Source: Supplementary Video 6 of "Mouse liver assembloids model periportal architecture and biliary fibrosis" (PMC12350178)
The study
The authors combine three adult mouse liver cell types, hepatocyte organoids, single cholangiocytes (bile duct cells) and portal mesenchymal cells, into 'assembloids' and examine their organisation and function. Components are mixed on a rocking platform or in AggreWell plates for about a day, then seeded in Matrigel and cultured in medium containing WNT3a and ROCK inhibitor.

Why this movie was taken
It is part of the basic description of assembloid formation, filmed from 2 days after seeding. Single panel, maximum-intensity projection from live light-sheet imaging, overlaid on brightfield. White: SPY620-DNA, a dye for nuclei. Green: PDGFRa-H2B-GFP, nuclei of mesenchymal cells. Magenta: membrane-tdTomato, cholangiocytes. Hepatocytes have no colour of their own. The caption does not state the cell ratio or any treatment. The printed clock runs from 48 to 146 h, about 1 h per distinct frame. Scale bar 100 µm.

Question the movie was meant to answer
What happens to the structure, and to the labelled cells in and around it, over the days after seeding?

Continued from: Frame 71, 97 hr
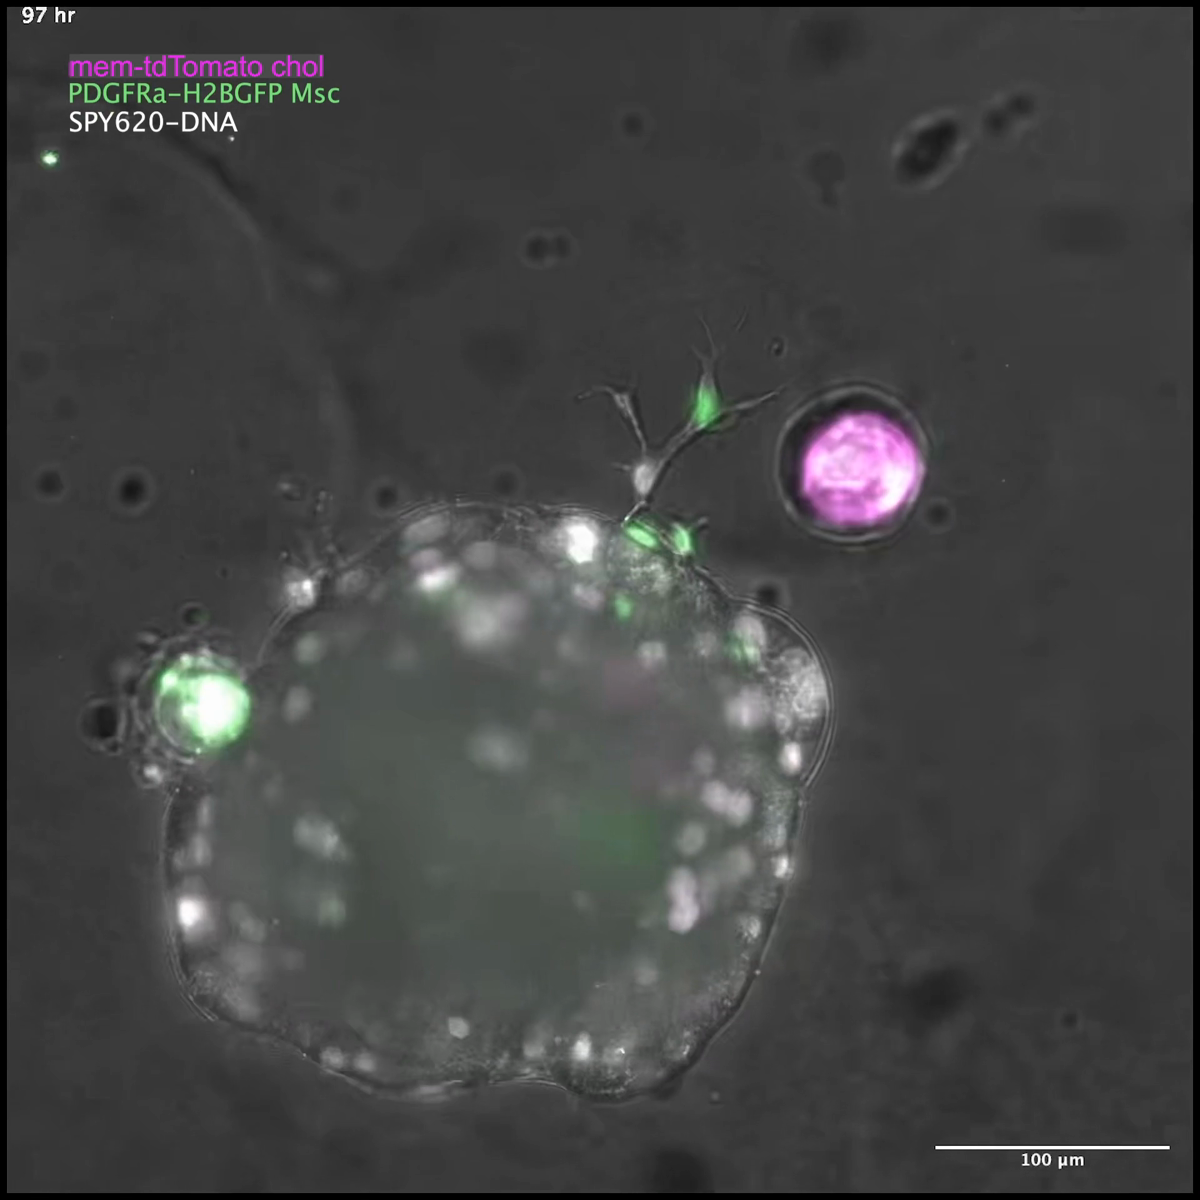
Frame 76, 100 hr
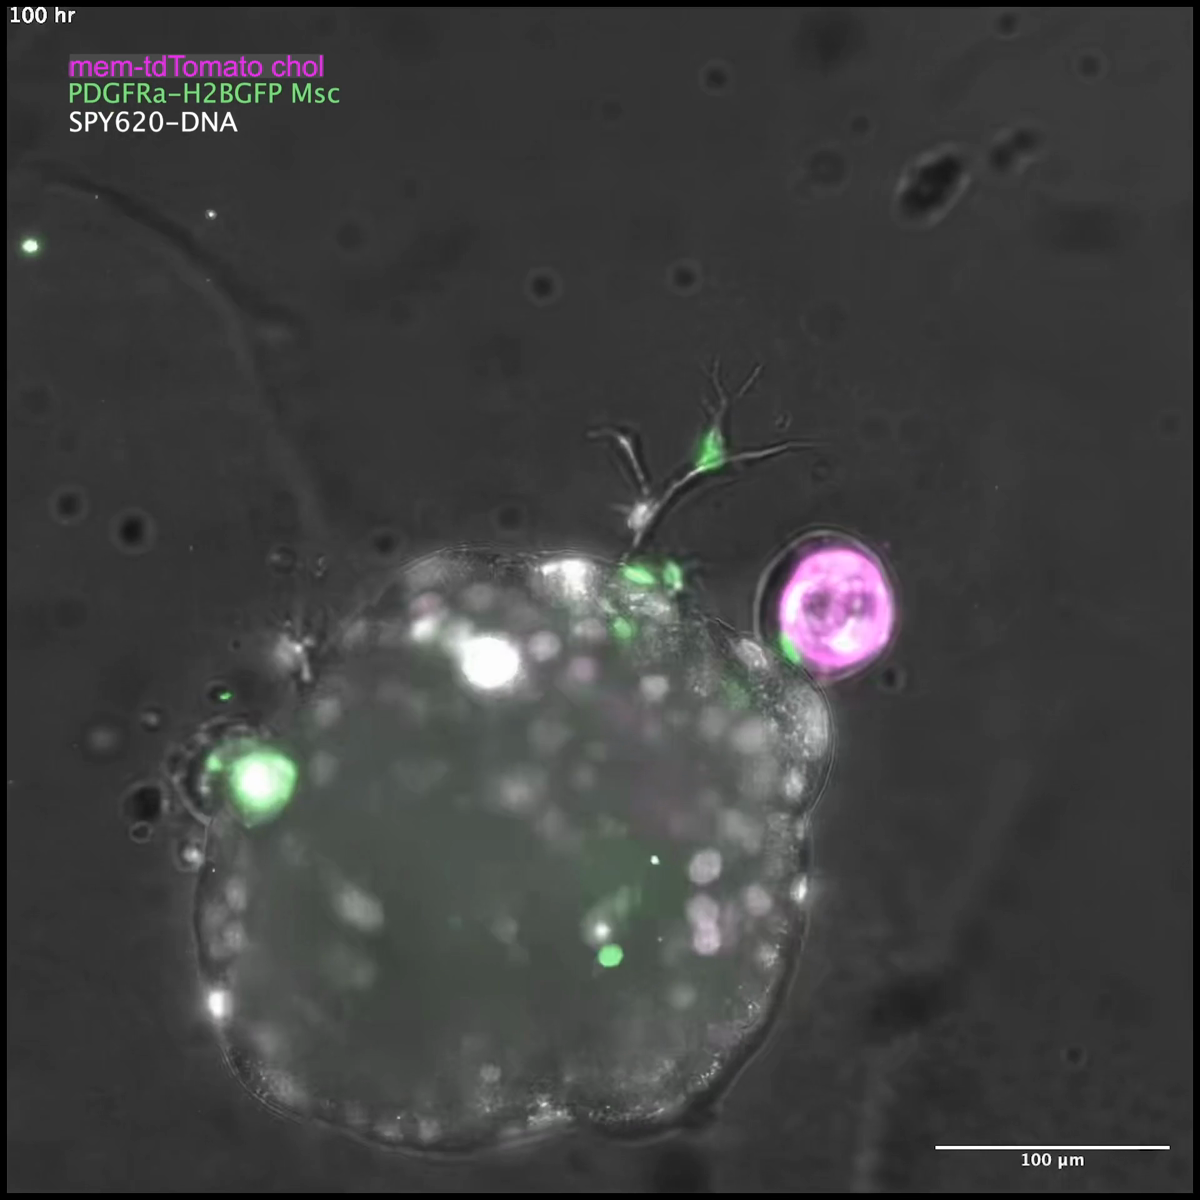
The satellite cholangiocytes reach the hepatocyte mass. In three hours they travel roughly 45 µm relative to the surface mesenchymal nuclei, at a steady 15 µm or so per hour, mostly along the flank, while the gap of about 30 µm to the nearest hepatocytes closes. By 100 h their outline abuts the hepatocyte surface in projection. The leading mesenchymal nucleus stays out in the gel and its branches still point outward as the satellite passes them, so this process does not reel it in. A particle beside the satellite travels with it, which again favours matrix deformation or settling. Whether the epithelia adhere is not yet clear.

From 99 h a PDGFRa-H2B-GFP spot shows on the satellite's hepatocyte-facing edge, probably its own mesenchymal nucleus turned into view; such a cell could help attach it. Two dark compartments within tdTomato may be small lumens, vacuoles or nuclei.

The mesenchymal clump now overlaps the hepatocyte edge, leaving particles outside, so it may be incorporating or lying over it. A large DNA-bright body sharpens inside the mass, and compact GFP spots appear near where a blurred GFP glow has sat since the start, so deep cells probably came into the imaged depth, though dying cells are possible.

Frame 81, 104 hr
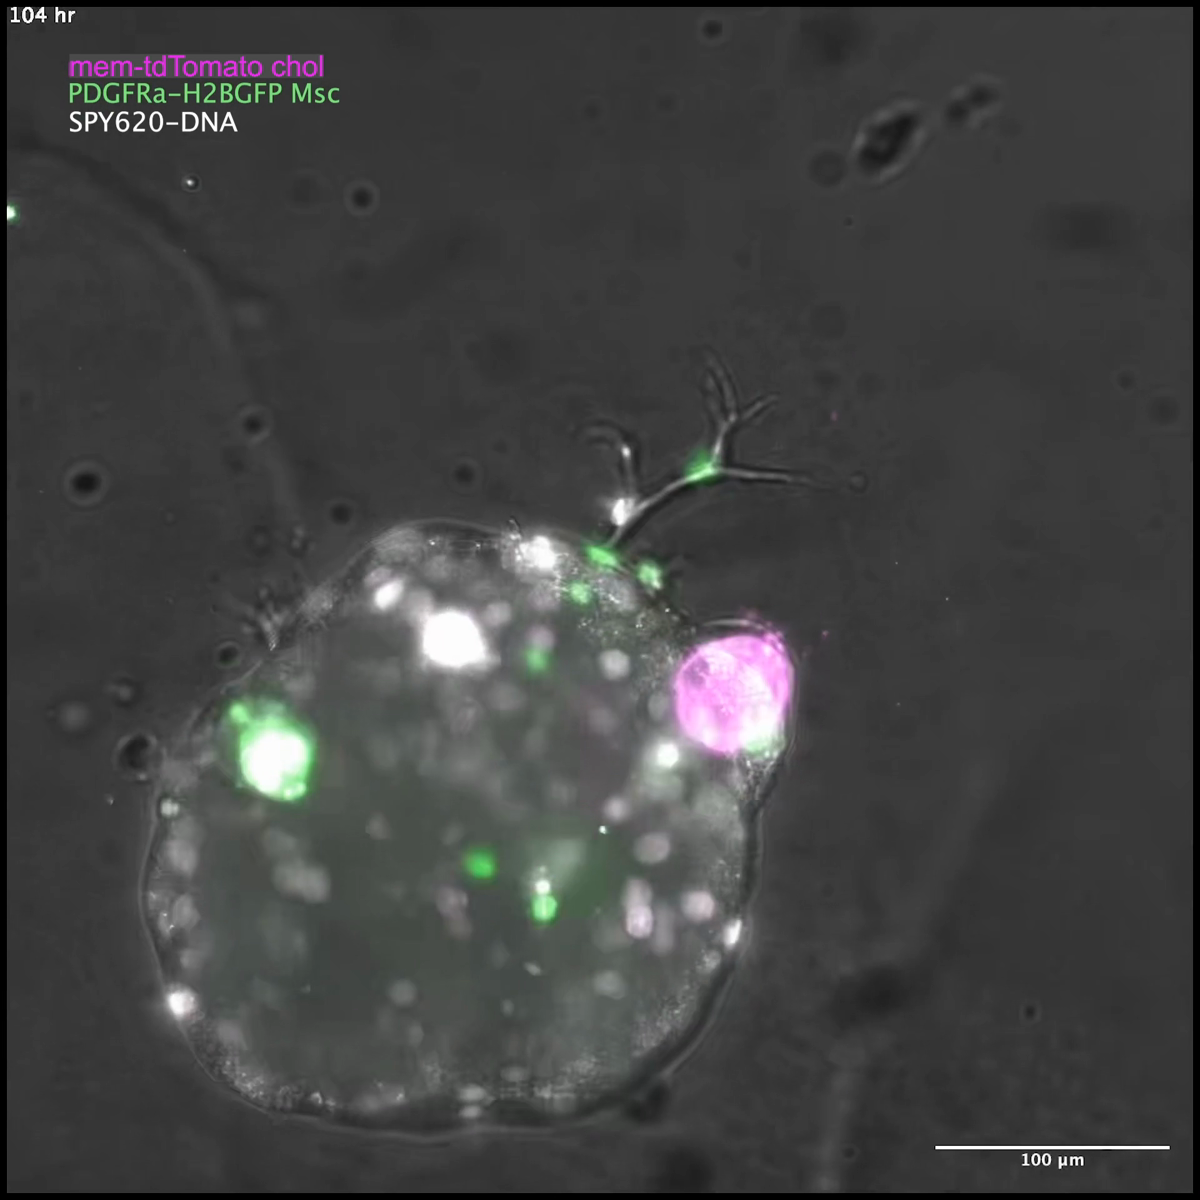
The satellite cholangiocytes go from abutting the hepatocyte mass to lying against, and partly within, its outline. The cluster first slides along the flank, about 25 µm in the first hour, then shifts inward while slowing. By 104 h roughly half its tdTomato-positive body lies inside the assembloid's contour, its separate rim is mostly lost, and hepatocyte margin tapers onto it. This is the strongest evidence so far for attachment, with adhesion probably widening the contact, although overlap in depth remains possible. The cluster stays rounded, with no spreading or duct.

Its PDGFRa-H2B-GFP nucleus sits at the contact until about 102 h. GFP then reappears at the opposite edge, suggesting that the cluster rolled or that this is another nucleus. The outer mesenchymal process stays extended and does not pull it in.

The mesenchymal clump also moves roughly 20 µm inward, and the outline now passes outside it. That could be incorporation, but two attached bodies moving inward from opposite edges is also what rolling would produce as it carried them across the faces of the assembloid. Last cleft smoothing fits compaction or slight rolling, which may also reveal the internal GFP nuclei.

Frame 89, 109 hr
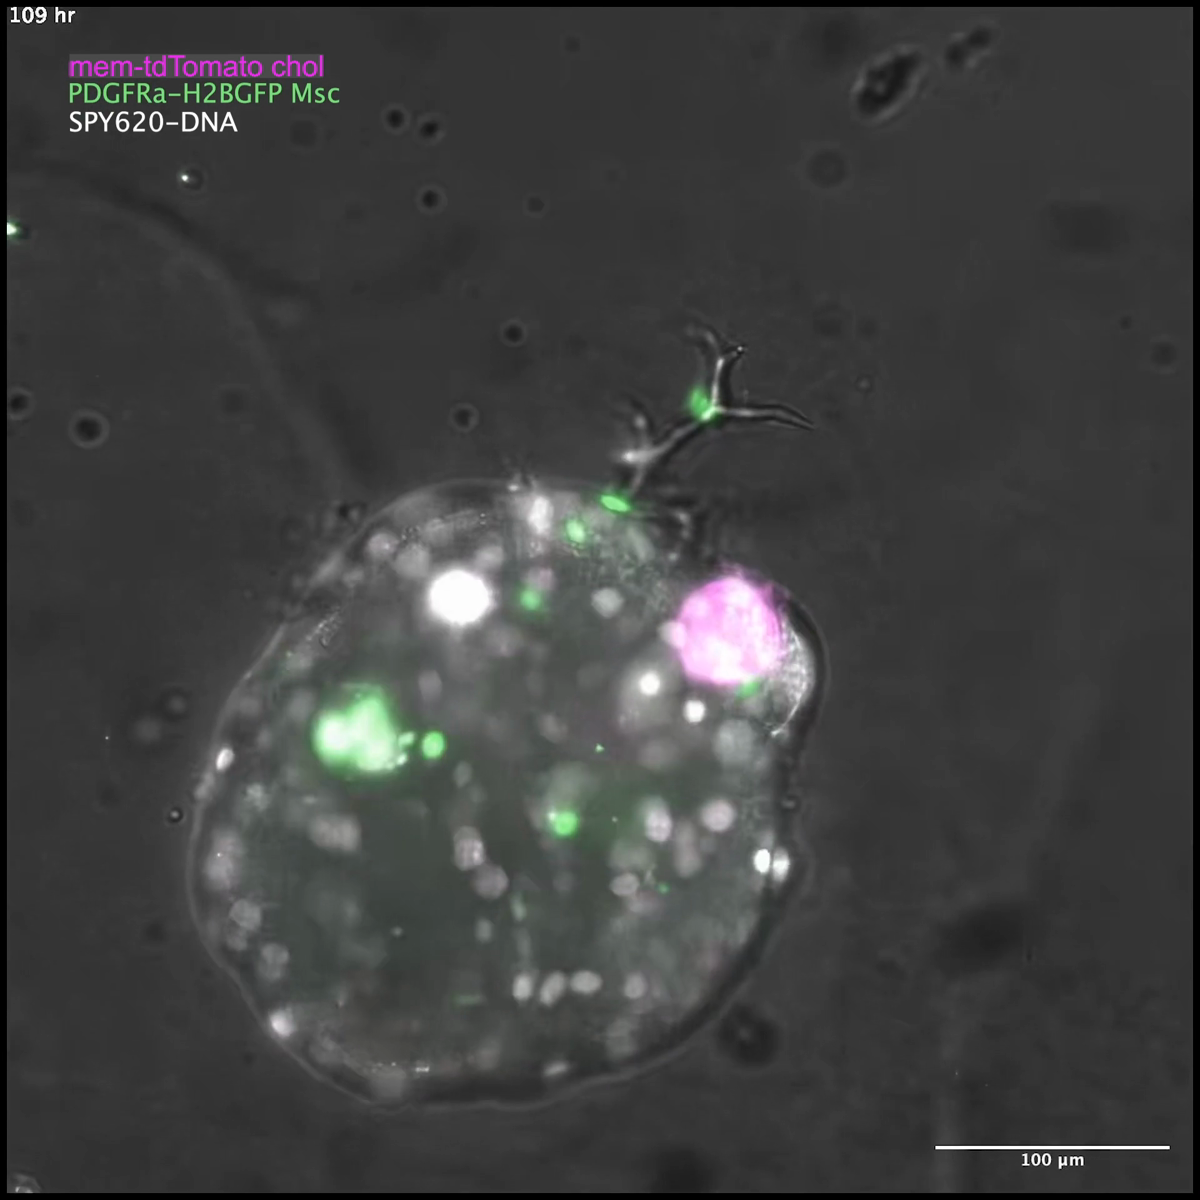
The assembloid holds the satellite cholangiocytes further inside its contour. A granular, tdTomato-negative bulge widens on their outer, lower side from about 106 h, and by 109 h it flanks the still-rounded cluster. A granular hepatocyte lobe already lay at this spot when the cluster docked, so the simplest reading is that the same lobe comes out from behind a cluster moving inward. Hepatocytes spreading around an adherent neighbour would look similar but is not needed. The gel-facing side remains exposed. A PDGFRa-H2B-GFP nucleus stays at the cholangiocyte-bulge junction, where it may support attachment.

A free PDGFRa-H2B-GFP nucleus closes about 100 µm on the mesenchymal clump between 104 and 107 h and meets its edge. By 109 h a GFP-positive body stands apart at that same edge, so it is more likely this arrival than a cell leaving the clump. Crawling may contribute, but opposite faces of a rolling body could also pass each other this way. The clump itself moves another 20 µm or so inward and becomes irregular; smaller fragments beside it allow cell death.

The whole assembloid turns by roughly 10 degrees, exposing new nuclei without measurable growth. The outer mesenchymal process swings with it, its leading nucleus still about 57 µm from the surface nucleus, while some arms shorten.

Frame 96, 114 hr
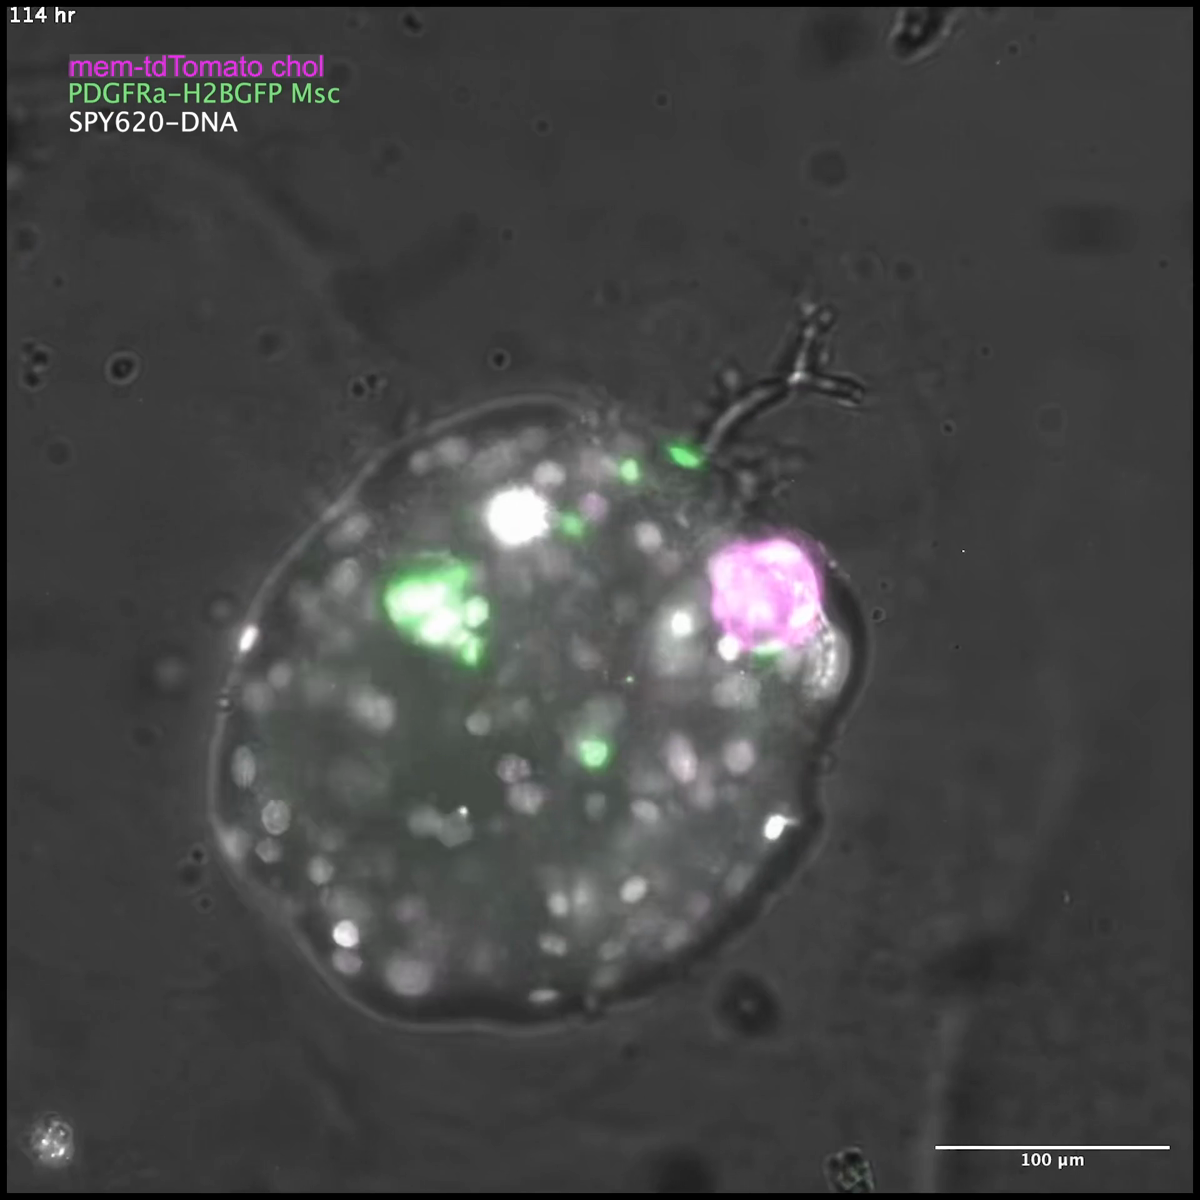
The mesenchymal clump draws in again rather than dispersing. It moves nearly 20 µm closer to both the cholangiocyte cluster and the DNA-bright body. The PDGFRa-H2B-GFP body beside it now lies against its edge, closing mostly after 113 h. This further weakens the departing-cell reading; adhesion is possible, but differential motion in depth during rolling could explain much of it, since the assembloid turns another 10 degrees or so.

The outer process turns with the assembloid and keeps its length, so its base remains anchored. Its leading nucleus loses GFP abruptly between 112 and 113 h. A distant GFP-positive particle disappears at the same time, favouring lost imaging depth over death, although the arms look blunter and beaded, so degeneration remains possible.

The cholangiocytes remain a rounded cluster about 45 µm across, still flanked by the tdTomato-negative bulge and a mesenchymal nucleus. Their attachment therefore persists through the rotation, without evident spreading, duct formation or growth.

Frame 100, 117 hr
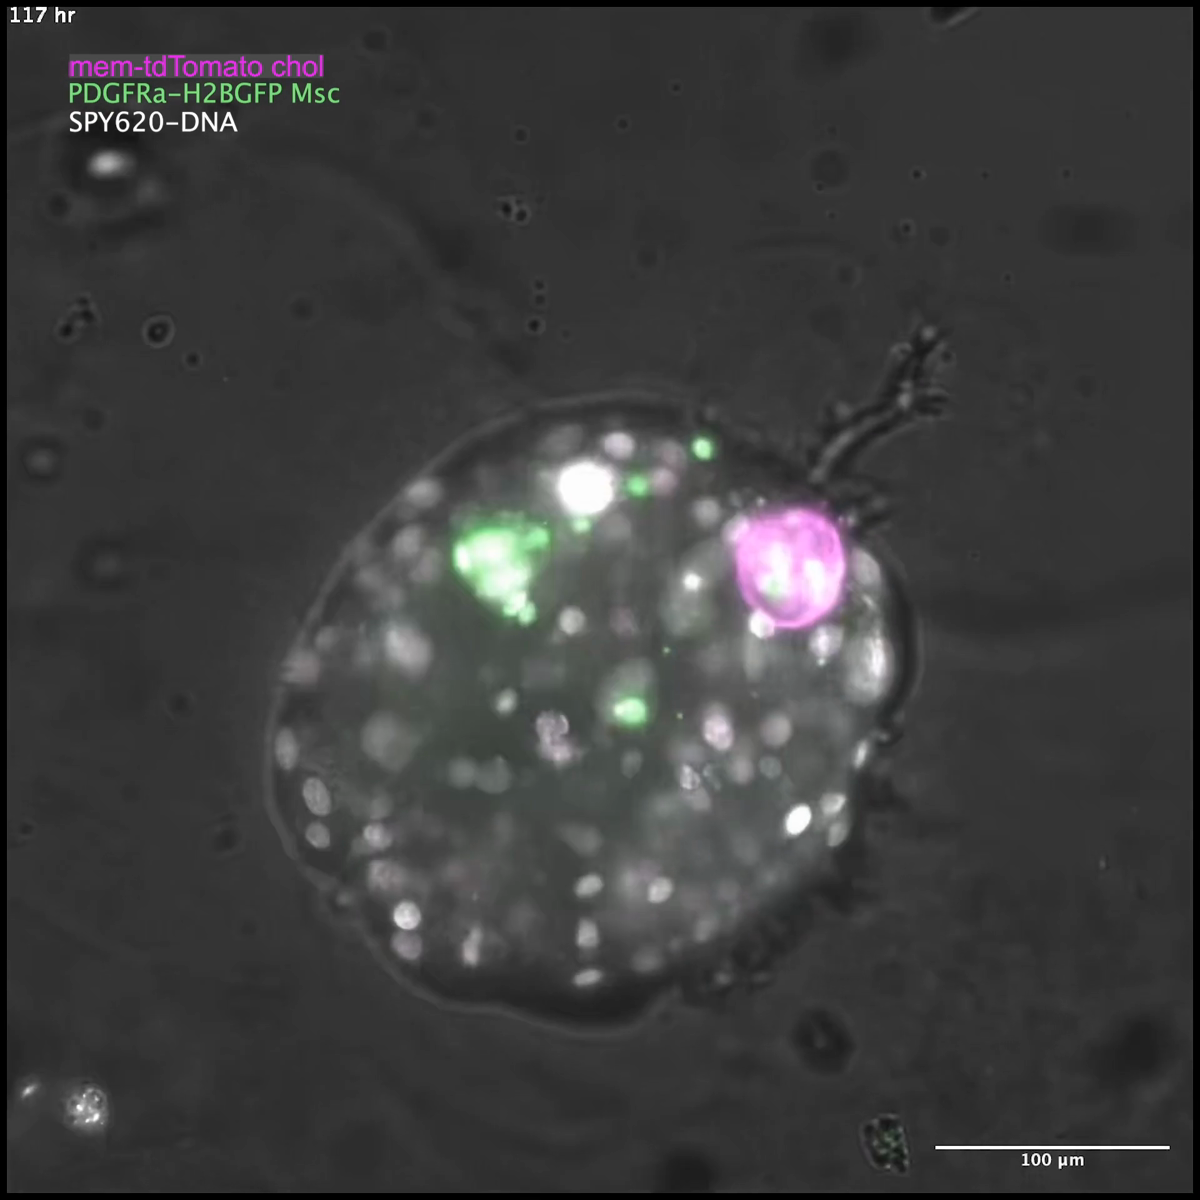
The assembloid encloses the cholangiocytes more fully. DNA-stained, tdTomato-negative tissue now extends up their outer flank, with a nucleus between them and the gel where tdTomato met the contour before, so hepatocytes are probably wrapping around them. Rolling could add to this, since nuclei on different sides shift unequally. The cluster stays about 50 µm across but becomes smoother, with a sharper membrane rim around darker compartments by 117 h. That fits a polarising cyst, though a focus change cannot be excluded and no lumen is proven. The PDGFRa-H2B-GFP signal at its edge now overlaps its interior in projection.

A GFP-positive body separates from the mesenchymal clump and reaches the DNA-bright body, mostly after 115 h. This revives the departing-cell reading I had weakened, if it is the same body throughout.

The outer process keeps its shaft, but its arms draw together. The surface mesenchymal nucleus near its base vanishes by 115 h, probably through rolling. Spiky, unlabelled projections appear along the lower flank and could be protrusions or debris.

